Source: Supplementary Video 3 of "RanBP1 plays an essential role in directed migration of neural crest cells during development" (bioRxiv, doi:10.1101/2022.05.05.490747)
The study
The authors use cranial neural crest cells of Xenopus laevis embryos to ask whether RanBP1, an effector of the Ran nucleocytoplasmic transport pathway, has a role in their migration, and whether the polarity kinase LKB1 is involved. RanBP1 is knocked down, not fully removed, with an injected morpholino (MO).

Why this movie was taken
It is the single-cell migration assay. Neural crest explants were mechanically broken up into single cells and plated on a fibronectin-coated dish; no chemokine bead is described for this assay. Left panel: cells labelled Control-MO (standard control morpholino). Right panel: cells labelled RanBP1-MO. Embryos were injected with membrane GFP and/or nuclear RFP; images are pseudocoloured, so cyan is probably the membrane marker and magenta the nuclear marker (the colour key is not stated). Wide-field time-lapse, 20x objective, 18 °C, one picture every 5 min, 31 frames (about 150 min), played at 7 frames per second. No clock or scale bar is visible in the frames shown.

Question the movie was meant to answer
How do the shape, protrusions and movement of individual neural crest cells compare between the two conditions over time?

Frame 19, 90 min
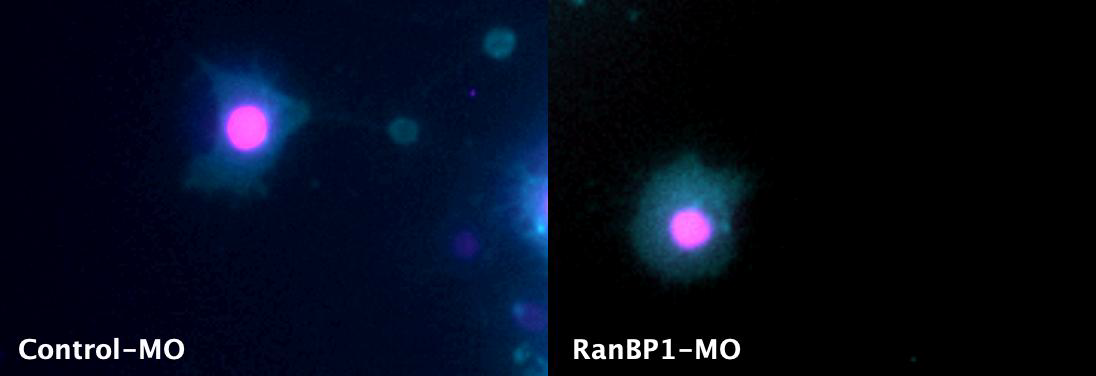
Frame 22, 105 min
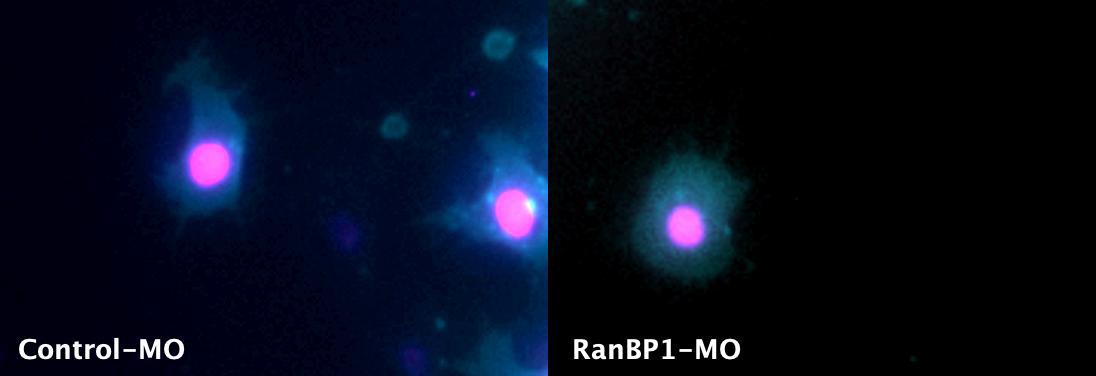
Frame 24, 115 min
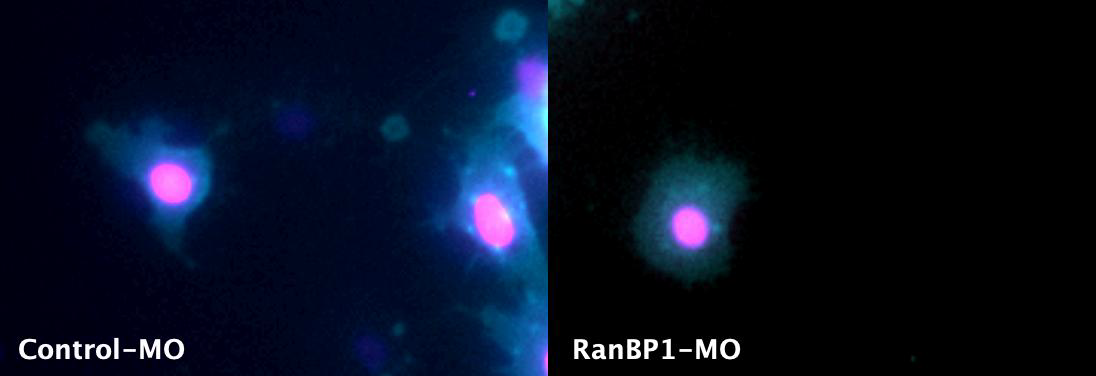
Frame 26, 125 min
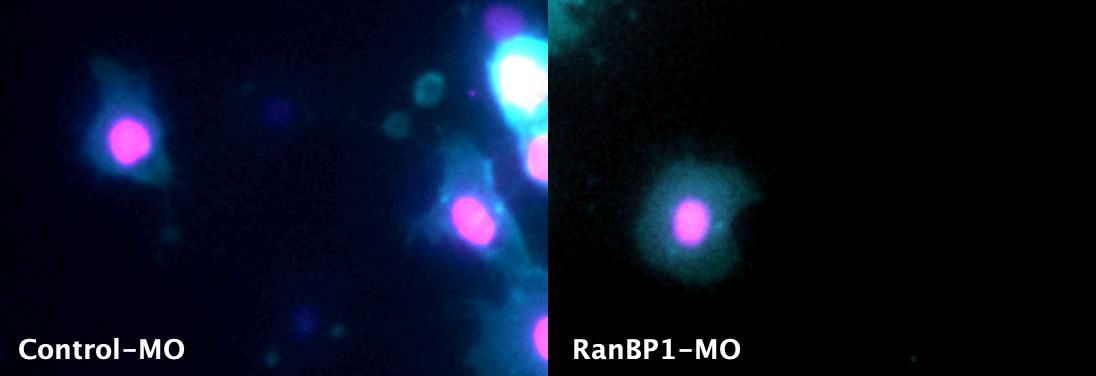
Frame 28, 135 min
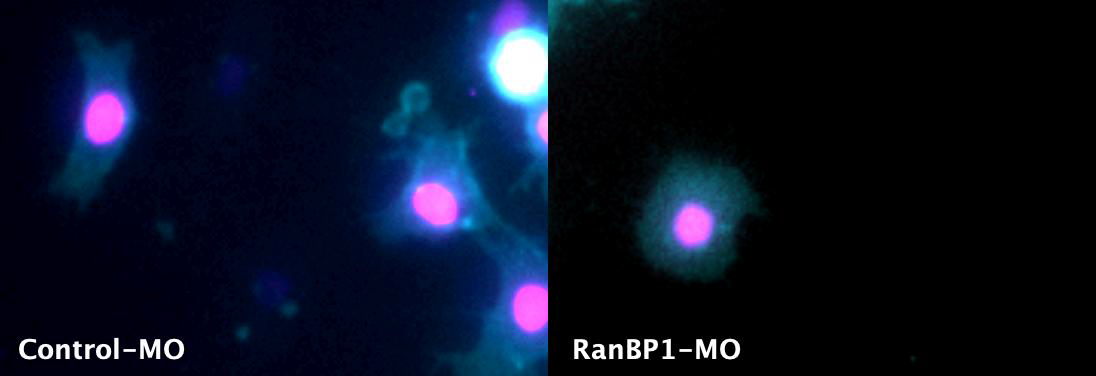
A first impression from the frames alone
A shed membrane body rests for about 25 min, then jumps about two nuclear diameters in one interval. Seen: the body hardly moves from 85 to 110 min and shifts slightly away from the other body at 115. By 120 it lies about two nuclear diameters away, close to the other body. It then creeps the remaining distance until they touch near 135. The other body stays put, so this is not stage drift. The notes describe only the later contact with the second cell. In the same interval the bright cell rounds up, and the second cell's thin front reaches toward the bodies. Inference: the body may have been tethered and snapped along a residual thread, pulled by a thin protrusion of the second cell, or pushed by the rounding cell. The object at 120 could also be a different body, as it is slightly larger and brighter.

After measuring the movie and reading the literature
Stranded cell fragment jumps along leftover membrane thread
In one movie of crawling frog neural crest cells, one nucleus-free blob of membrane on an old trailing thread sat still for 25 minutes, shifted slightly outward as another cell arrived, then moved about two nuclear diameters along the line of the thread within five minutes; a tether letting go is the likeliest cause but was not tested.

The deciding tests, faster imaging and cutting the thread, cannot be run on this file, so the cause is inferred. The sequence is 1 of 2 large shed bodies, once, in one control panel.

As the first control cell crawls away it leaves a long membrane thread. A round, nucleus-free body about 0.7 of a nuclear diameter wide slides into the panel along it at 80-85 min. It came from beyond the panel edge, so calling it a remnant of that cell's tail is only partly supported. The lower body does appear where the tail had been.

The upper body rests from 85 to 110 min, with steps of at most 1.4 px. At 115 min it has shifted 21.6 px up and right; by 120 min it has moved 95.9 px down and left, about two nuclear diameters. It then creeps to the other body, meeting it near 135 min. The first reader's description holds. Size, brightness and ring shape say it is the same body. The lower body stays put, floaters show no matching burst and cells show no time gap.

A faint ridge runs from the resting body at 148-151 degrees in five of six frames and at 144 degrees in frame 24. It fails in frame 20, is unstable in frame 21, and single-frame scores are modest; but no background point of 150 matched its agreement. The jump is at 144.7 degrees and lands about 1 px from the line; the ridge behind the body is gone in frame 25. Three of four steps above 15 px, from both bodies, follow a measured thread. The fourth, the outward shift just before the jump, is about 18-25 degrees off.

I conclude that the thread guided the jump. That the body slid or recoiled when a hold failed is my best reading (60%); a push by the arriving bright cell along the same line is next (24%). A pull by the second cell has no visible filopodium behind it. Five-minute sampling cannot separate a snap from a steady slide, and the minimum speed is about that of a crawling control cell.

The paper does not report it in the text read or in Figs. 5-7, though Fig. 6B shows trailing fibres. Chick neural crest fibres with much smaller vesicles and later uptake are known. What remains is one large fragment's jump along such a line: a small, mechanically ordinary addition.

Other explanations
1. Push by the rounding bright cell, with the thread as a rail (24%). For: the cell and a round red object reach the old site in frame 25, and the outward shift off the thread axis fits a shove. Against: the body ends 68-71 px from the bright region, so the cell must have thrown it or drawn back. It could also be the trigger for the first explanation.
2. Pull by a thin protrusion of the second cell (6%). For: its front and small spots lie below the landing site. Against: no filopodium is seen reaching the body in frames 24-25, though a 5 min gap could hide one.
3. A different body (6%). For: the gap. Against: matched size, brightness and ring shape, and no second body left over.
4. Flow or drift (3%). For: the lower floater moves left 35.7 px. Against: the still lower body, and no burst.
5. Active crawling by an enucleated fragment (1%). The minimum speed, about 5 um/min by a rough scale from Fig. 6B, is near the control cell median of about 4.3 um/min, so speed does not exclude it; it stays round and had been still.

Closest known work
Nearest, PMC9270958 (passages opened): chick cranial neural crest cells leave thin branching retraction fibres with attached round vesicles 0.3-2 um wide (migrasomes); fibres degrade and a vesicle is taken up by a nearby cell. Same: cell type, fibres, stranded bodies, later contact with a cell. Different: the body here is about 0.7 nuclear diameter, roughly 8-9 um. Left as new: one long stepwise movement of such a large body along the fibre's line, not mentioned in the passages read.
PMC11473597 (passages opened): migrasomes 0.5-3 um, retractosomes 50-250 nm; detach, stay or are engulfed. Both are much smaller.
PMC7617726 (passages opened): membrane tension and pearling in migrasome formation; no movement of this kind in the passages seen.
PMC5988567 (passages opened): Xenopus neural crest cells build tension at contacts and separate suddenly; recoil after ablation. Same cells and idea, but live cells, not fragments.
Abstract only: PMC6414652 (matrix recoil drives sudden cell movement); PMC6334941 (theory of solid particles moving along membrane tubes).

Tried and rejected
Drift, flow and missing-frame checks: none explains the jump. Identity swap: no support. Straight tether joining the two bodies: not shown; the ridge misses the direction to the lower body by about 7-10 degrees while the body rests and 5 degrees in frame 24. Tether to the upper right or the incoming cell: no consistent ray; the one high score (frame 22, z 4.6) points to that cell's edge and does not recur at that angle in frame 23. Ridge at the old site after frame 25: contaminated by glare and not used. Ridge in frames 20-21: absent or unstable. Other movies: threads not resolved.

